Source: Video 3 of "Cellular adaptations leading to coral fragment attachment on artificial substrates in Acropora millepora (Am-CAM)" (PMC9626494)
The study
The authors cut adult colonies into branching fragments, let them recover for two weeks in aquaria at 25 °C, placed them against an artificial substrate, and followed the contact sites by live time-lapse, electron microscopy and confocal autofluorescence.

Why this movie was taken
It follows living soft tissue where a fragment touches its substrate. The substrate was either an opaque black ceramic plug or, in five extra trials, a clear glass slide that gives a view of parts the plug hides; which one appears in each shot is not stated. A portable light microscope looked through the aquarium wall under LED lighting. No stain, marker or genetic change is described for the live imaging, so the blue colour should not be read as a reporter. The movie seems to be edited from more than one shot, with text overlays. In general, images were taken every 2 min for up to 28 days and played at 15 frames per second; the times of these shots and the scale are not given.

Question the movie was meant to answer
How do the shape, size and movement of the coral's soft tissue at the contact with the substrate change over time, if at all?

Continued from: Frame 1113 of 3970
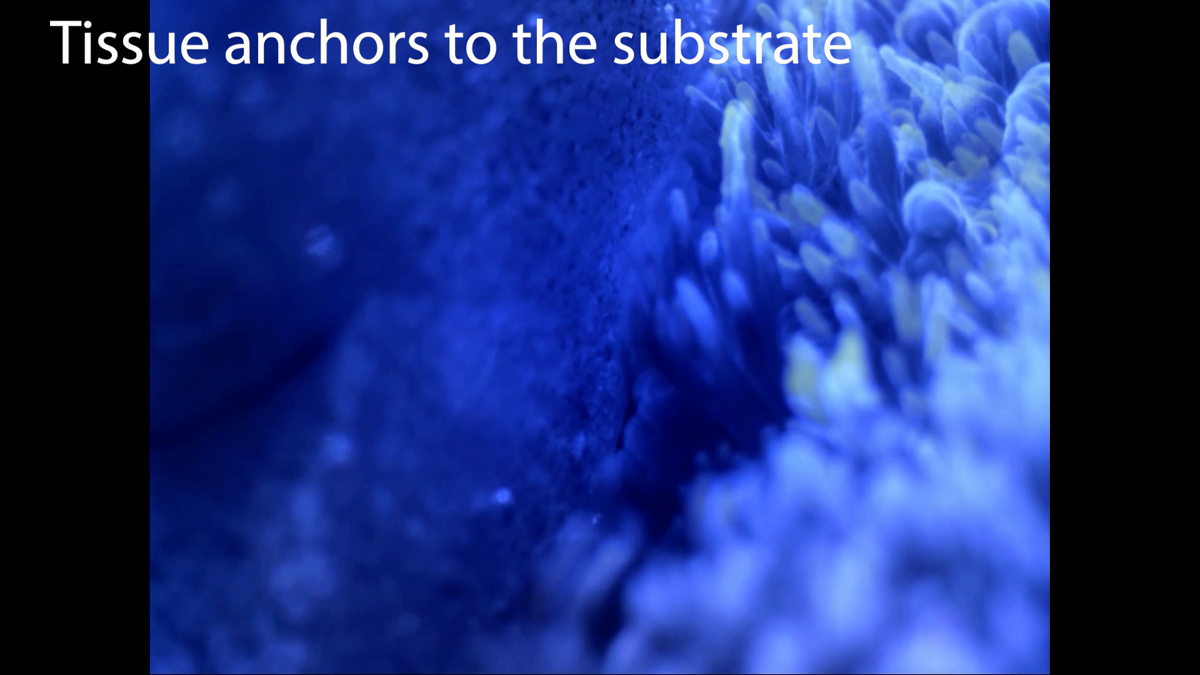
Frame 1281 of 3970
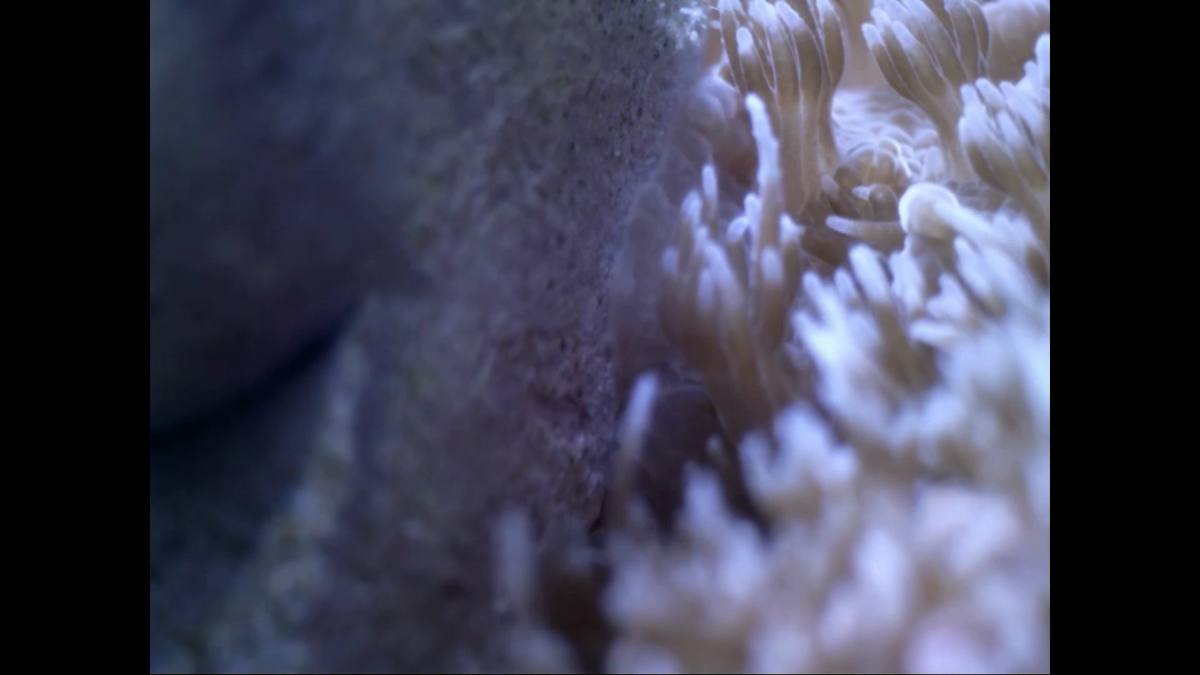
The coenosarc at the contact is filling out: its upper rim becomes a broad, smooth, translucent sheet against the substrate and keeps that form for the second half of the interval. Its edge ends slightly further forward, so flattening and a small advance go together. Below it, the lower lobe first pulls back into folds and the slit beside it widens. The lobe then rounds out and much of the slit is closed or hidden by tentacles, but lobe and slit can both be seen again near the end, so the lower hold remains loose.

The sheet remains visible in both lightings, so illumination alone does not create it. It is paler than the brown polyp column, suggesting fewer symbiotic algae or thinner, stretched tissue. Newly spreading coral margins elsewhere are often similarly pale.

The crowns near the contact stay extended while the lobe first folds, again suggesting local control of muscle and fluid. As the light whitens, however, nearly all crowns draw in to tight rosettes and then refill, and the sheet keeps its edge through this. Sustained contact fits the named anchoring, but adhesive secretion or skeleton beneath cannot be seen. The long blue phase probably joins a dusk to a later dawn, so its length says little about real time.

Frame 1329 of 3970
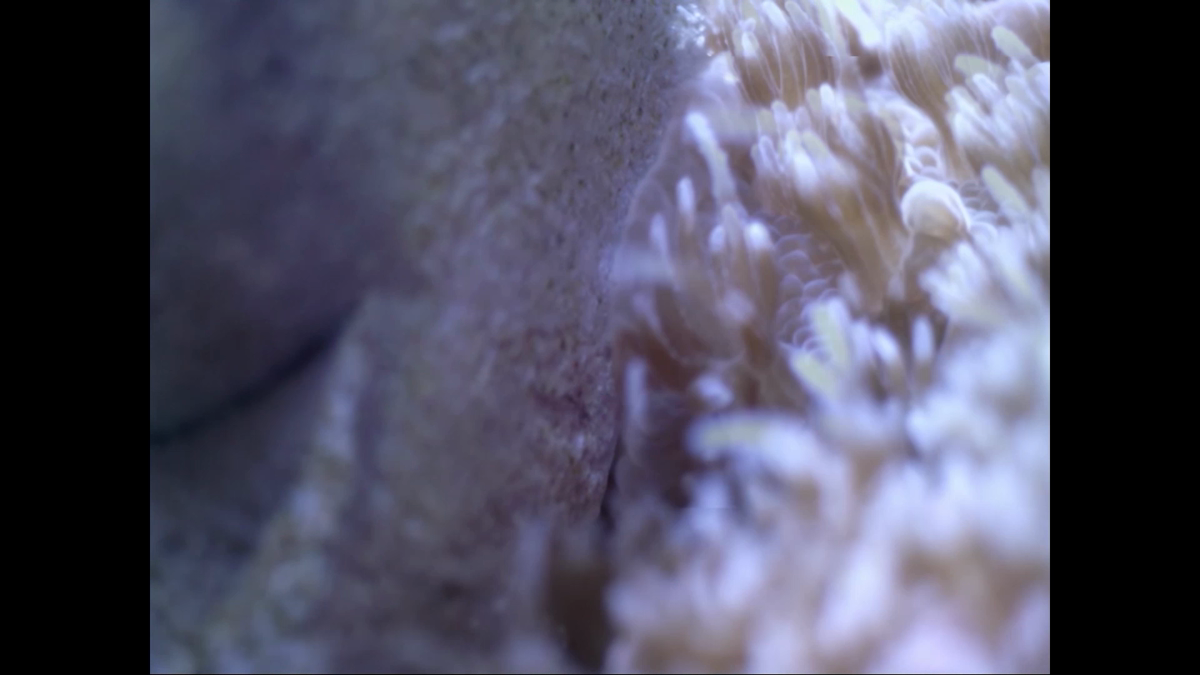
The coenosarc keeps its broad translucent sheet against the substrate while the lobe below remains mobile, so the two parts of the contact still behave differently. The sheet stays in place throughout and ends with a clear, continuous edge, but it has not measurably advanced. The lobe becomes knobbly and pulls away early, rounds out, and is folded beside an open slit again near the end; a slit is still there in the last views, although a tentacle partly hides the lobe. The hold on the lower surface is therefore still temporary, and the earlier filling out was not a lasting gain there.

Polyps act independently. One behind the contact refills from short, sideways tentacles into a full crown within a few views, whereas the polyp at the contact later shortens and splays. Such speed suits muscle relaxation and fluid refilling. Scaly coenosarc shows between them, its relief probably set by skeletal spines beneath. The sheet's stability through this movement fits adhesion, but skeletal support could also explain it.

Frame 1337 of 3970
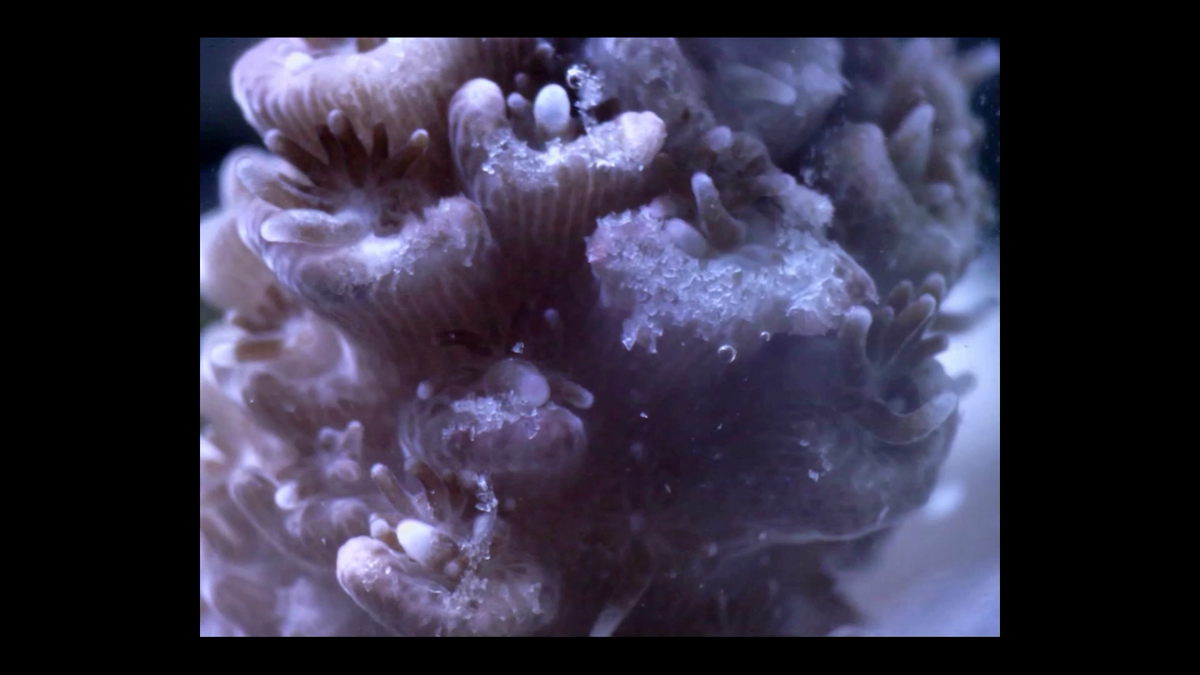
The movie has cut to another contact site, so the differences from the last frame are not a tissue response, and the earlier margin's hold remains unresolved. This view is a new baseline.

Here the fragment's polyps sit partly extended in cup-shaped corallites, with tentacles around pale oral discs and often one thicker, pale tentacle. *Acropora* polyps typically have 12 tentacles, one often enlarged. The coenosarc follows the cups closely; its regular stripes probably reflect skeletal ribs beneath.

Glassy, angular grains crust several of the lips that project furthest toward the viewer. That placing suits lips pressed against a clear substrate, with tissue rubbed away and aragonite laid bare. Strands of grains beside tentacles and scattered loose grains look more like particles caught in mucus, so both kinds are probably present. If so, cilia and mucus should move the loose ones; exposed skeleton should stay until tissue covers it.

The smooth expanse with a thin, translucent edge beside the pale background carries tentacles of its own, so it is the wall of another polyp rather than a sheet spreading at the contact. No spread or flattened tissue is evident around the crusted lips yet.

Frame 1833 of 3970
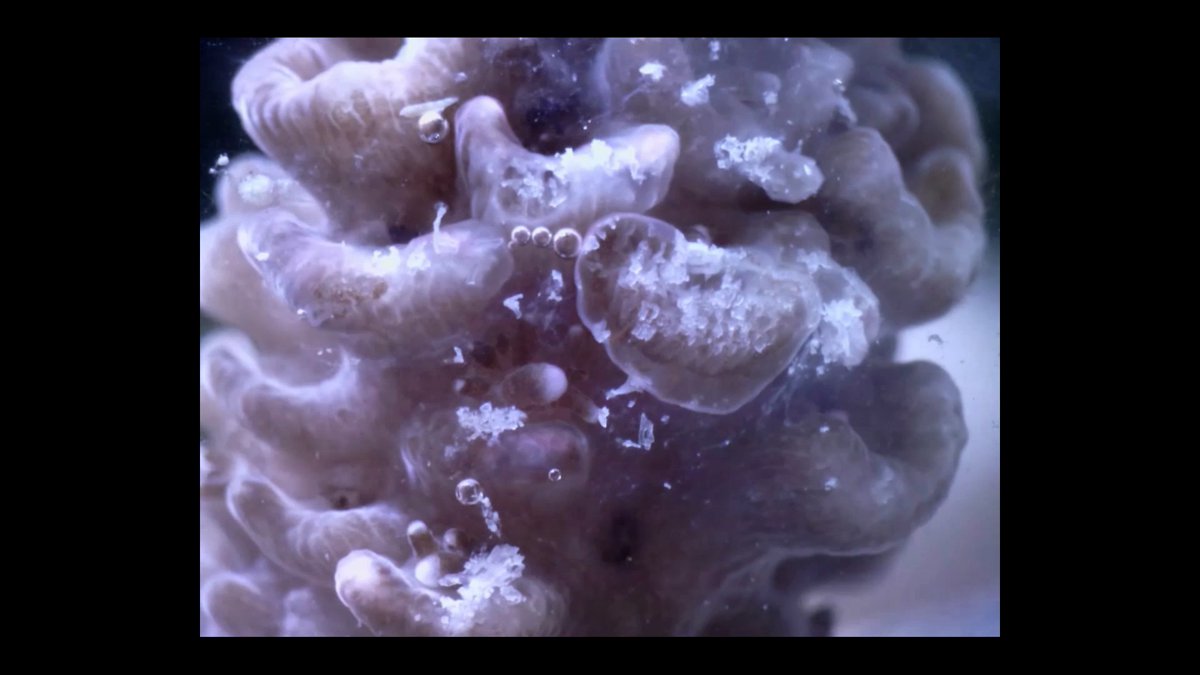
The coral is responding to injury at the contact, first with its digestive organs and then by spreading tissue. The overlay says wounds form on contact, and the crusted lips fit that: the central grains keep their places, so most are probably bare skeleton. The polyps then put out long, coiled mesenterial filaments. A few appear under blue light, their number grows through the following white phase, and they form dense tangles over the lips and the spaces between as the light turns blue again. Most have gone by the next white phase; smaller sets return around the following blue one. These ciliated edges of the gut partitions carry stinging and enzyme-secreting cells. They could digest biofilm or damaged tissue, as the overlay's "clean" implies, though removal of material is not visible.

A translucent sheet with a bright rim first shows just below the most heavily crusted lip while the last filaments are still out. It widens, and after the next blue phase its separate lobes share one rounded outline around the wound. Unlike the earlier lobe, this advance persists. It is probably coenosarc flattening against clear glass, by epithelial spreading and inflation; cell division cannot be judged. Abrupt changes within the blue phases suggest missing nights, so the gain probably took days. The wound remains partly grainy at the end.

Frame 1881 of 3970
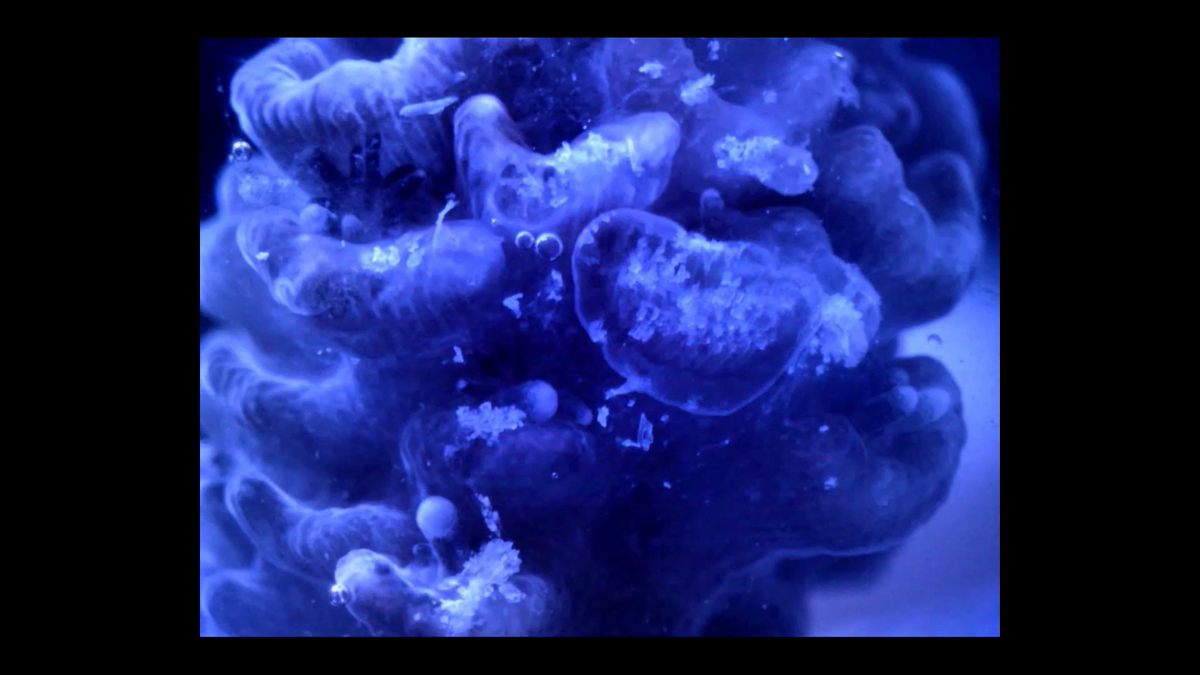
The coral is holding its new contact while the polyps stay active. The translucent sheet around the crusted lip keeps almost the same bright outline throughout, its area changing by no more than a few per cent within this lit phase, so its spreading has paused. It does not recoil as nearby tentacles come and go, which fits adhesion to the surface, though pressure alone could also hold it. A rim also outlines a flattened patch on a neighbouring lip by the end, perhaps a second contact, but blue light may simply reveal it.

The lower polyp opens into a star of tentacles, closes, then fans out again before drawing in, a pace set by muscle and fluid. Its round, pale knob is probably a tentacle tip seen end-on. A looped, translucent strand emerges from another lip, withdraws and reappears before going again; it is probably a mesenterial filament, so digestive activity may continue locally alongside attachment.

Grains beside the lower polyp shift as it opens, so those are probably loose or mucus-bound, unlike the stationary wound grains.

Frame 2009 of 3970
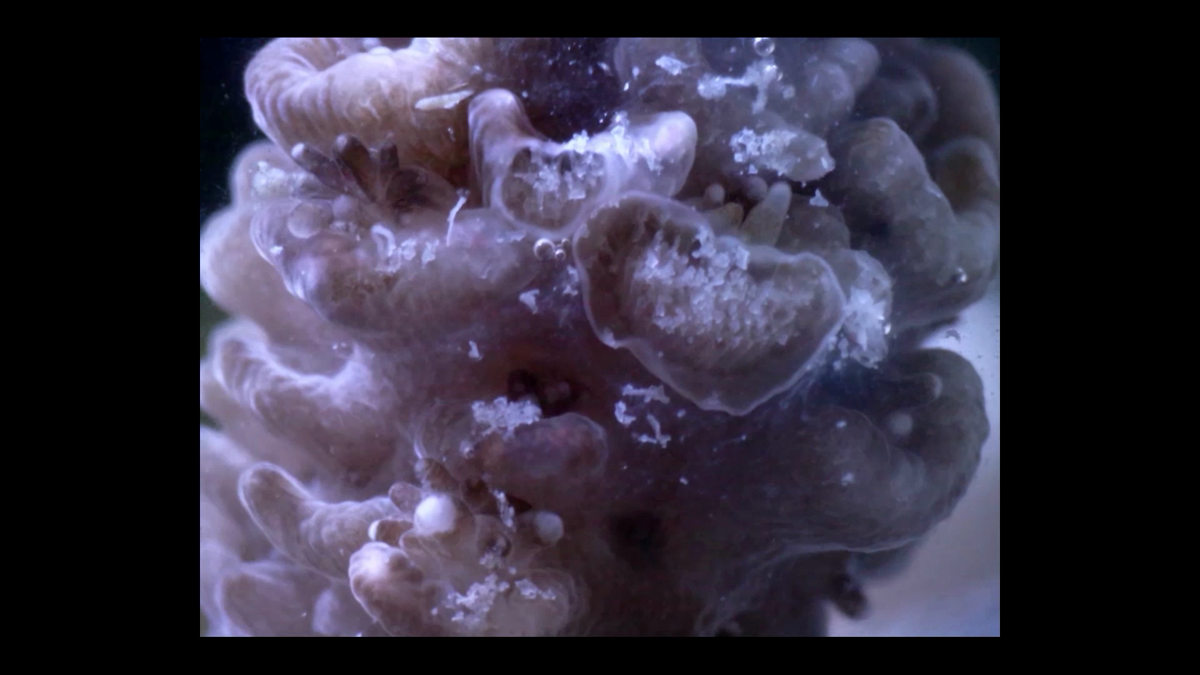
The coral turns its digestive organs on its own new contact, and the sheet loses ground locally but not overall. Within the blue phase, after a jump that probably hides the night, looped mesenterial filaments lie in a mass across the wound and over the sheet's lower edge; they thin out as the light whitens and are gone soon after. The sheet then shows a kidney-shaped outline, indented on the side facing the polyp behind the lip and dented along the lower margin where the filaments had coiled. Elsewhere it reaches further out, toward the grains on its far side, so its outlined area is not smaller than before. The overlay calls this autolysis with detachment. Enzymes from the filament gland cells could loosen or digest tissue, but muscle contraction or mechanical drag could also produce so small a retreat.

The neighbouring lip's bright-rimmed patch grows and persists under white light, so it is a real second contact, its edge now close to the first sheet. Digestion and attachment therefore proceed side by side. Some wound grains bunch up after the filaments pass, so not all are fixed skeleton, as I had favoured.

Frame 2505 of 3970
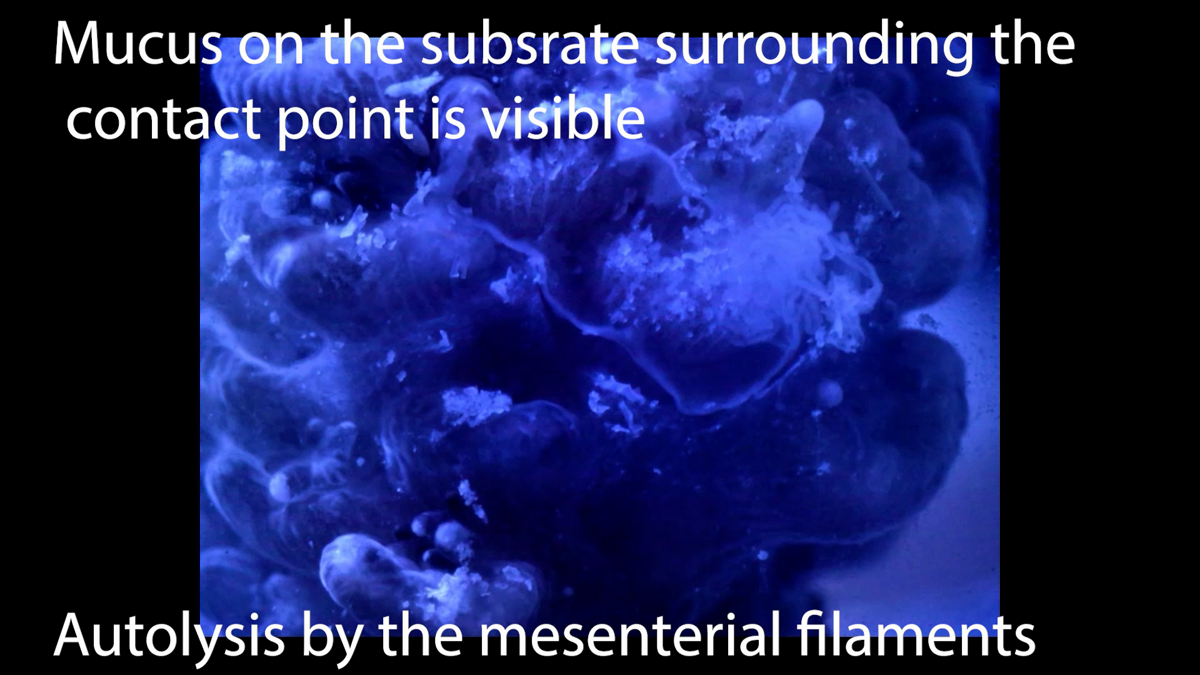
The coral joins its two contacts into one sheet, then part of that sheet lets go while digestive filaments swarm over it. The main sheet first spreads and rounds out, gaining roughly a third in area. A dense tangle of mesenterial filaments then covers its wound. When the light next turns blue, the border between the two patches has gone and one bright rim runs along both, so the coenosarc has probably fused; meeting edges of one colony would recognise each other as self.

At the same time, bundles of filaments run from the wound to the lower rim, converge there, and stream far beyond it. They appear to leave through or beneath the rim, which is drawn to a point at their exit. As they shorten and leave, the rim facing the polyp is broken back to the wound grains, the far side stands clear of the grains it had reached, and the lower side is cut back to a slant. The joined outline is about a tenth smaller than the two patches were. This fits the overlay's detachment and makes enzymatic loosening plausible, though pulling by the filaments or contraction remains possible. Filaments keep working on the far edge and mass there again under blue light.

Fine strands later stretch from the lower rim to grains outside it, probably the mucus named by the overlay, which could trap debris or help adhesion.

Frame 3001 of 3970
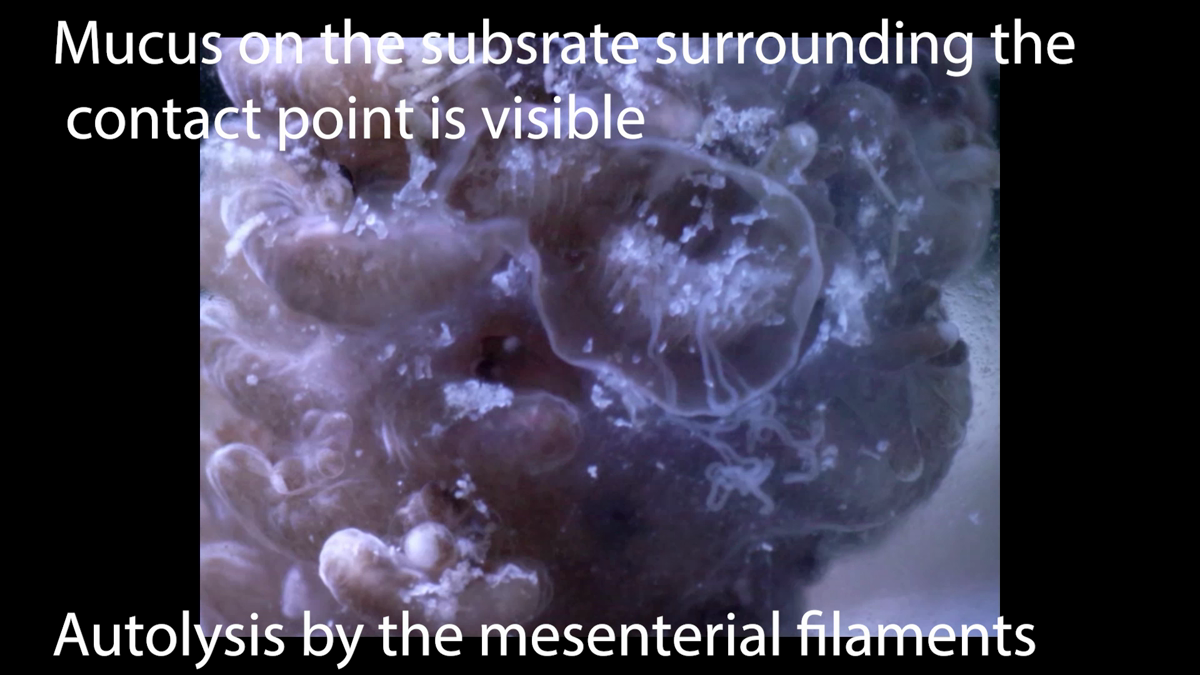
The attached sheet recovers and grows while the polyps send digestive filaments first to one side of it, then straight across it. The filament mass on the far edge has gone by the early white-light views, and an unbroken rim again runs along the side facing the polyp. That loss was therefore reversible, although the far side still stops short of its former position. A new tangle then lies over the junction with the neighbouring patch, from late white light through the blue phase, and the joined rim is still there after it leaves. The sheet next widens along its upper far side while its lowest edge barely moves. Its area ends roughly a quarter larger than at its reduced stage, so coenosarc spreading currently outpaces any digestion.

After the blue phase, several filaments again run from the grainy wound to the lower rim and coil on the surface beyond it. They probably travel inside or under the sheet and leave through the tissue or beneath its edge; sea anemones likewise eject filaments through the body wall. Enzymes and cilia there could clear ground for advance, but the rim has neither advanced nor detached at that spot. A pale web among the coils soon disperses and may include mucus.

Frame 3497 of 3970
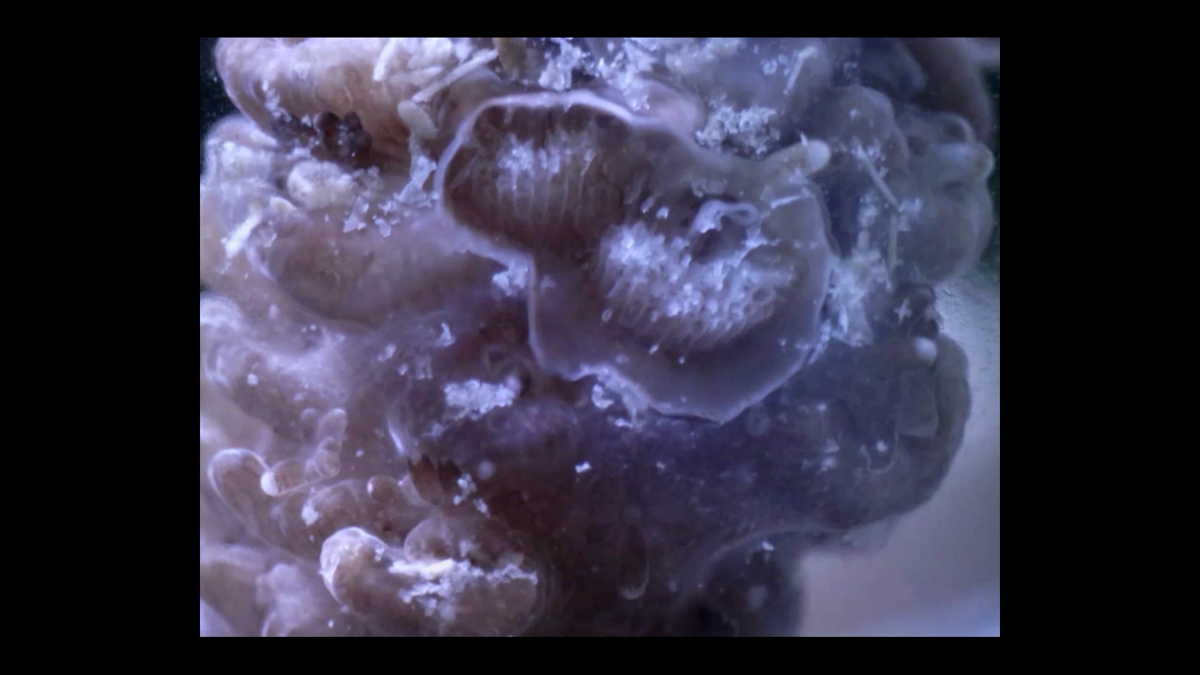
The coral consolidates its joined sheet, with the neighbouring patch making the main gain, while digestion at the lower rim continues for much of the interval before it subsides. Filaments still run from the wound to that rim at the start, draw in, and are then sent out again after the first blue phase, coiling in tangles well beyond the rim through most of the next white phase. A dense tangle also covers the wound briefly. The coils have left before the light turns blue again. The rim survives all this and ends slightly further out, with a broader pale band inside it, so filament activity here has not caused lasting detachment. It could have cleared ground for advance, but the order of events alone cannot prove that.

The neighbouring patch keeps a soft outline for most of the interval, then broadens and gains a crisp, rounded rim around the change to blue light. The outline persists in white light, so lighting did not create it. Together the sheet gains about a sixth in area. Coenosarc probably flattened more tightly against the glass, through epithelial spreading and fluid pressure. Its striped relief probably shows underlying skeletal ribs. The main wound stays grainy, with a looped strand, probably a filament, still on it; new skeleton cannot be identified.

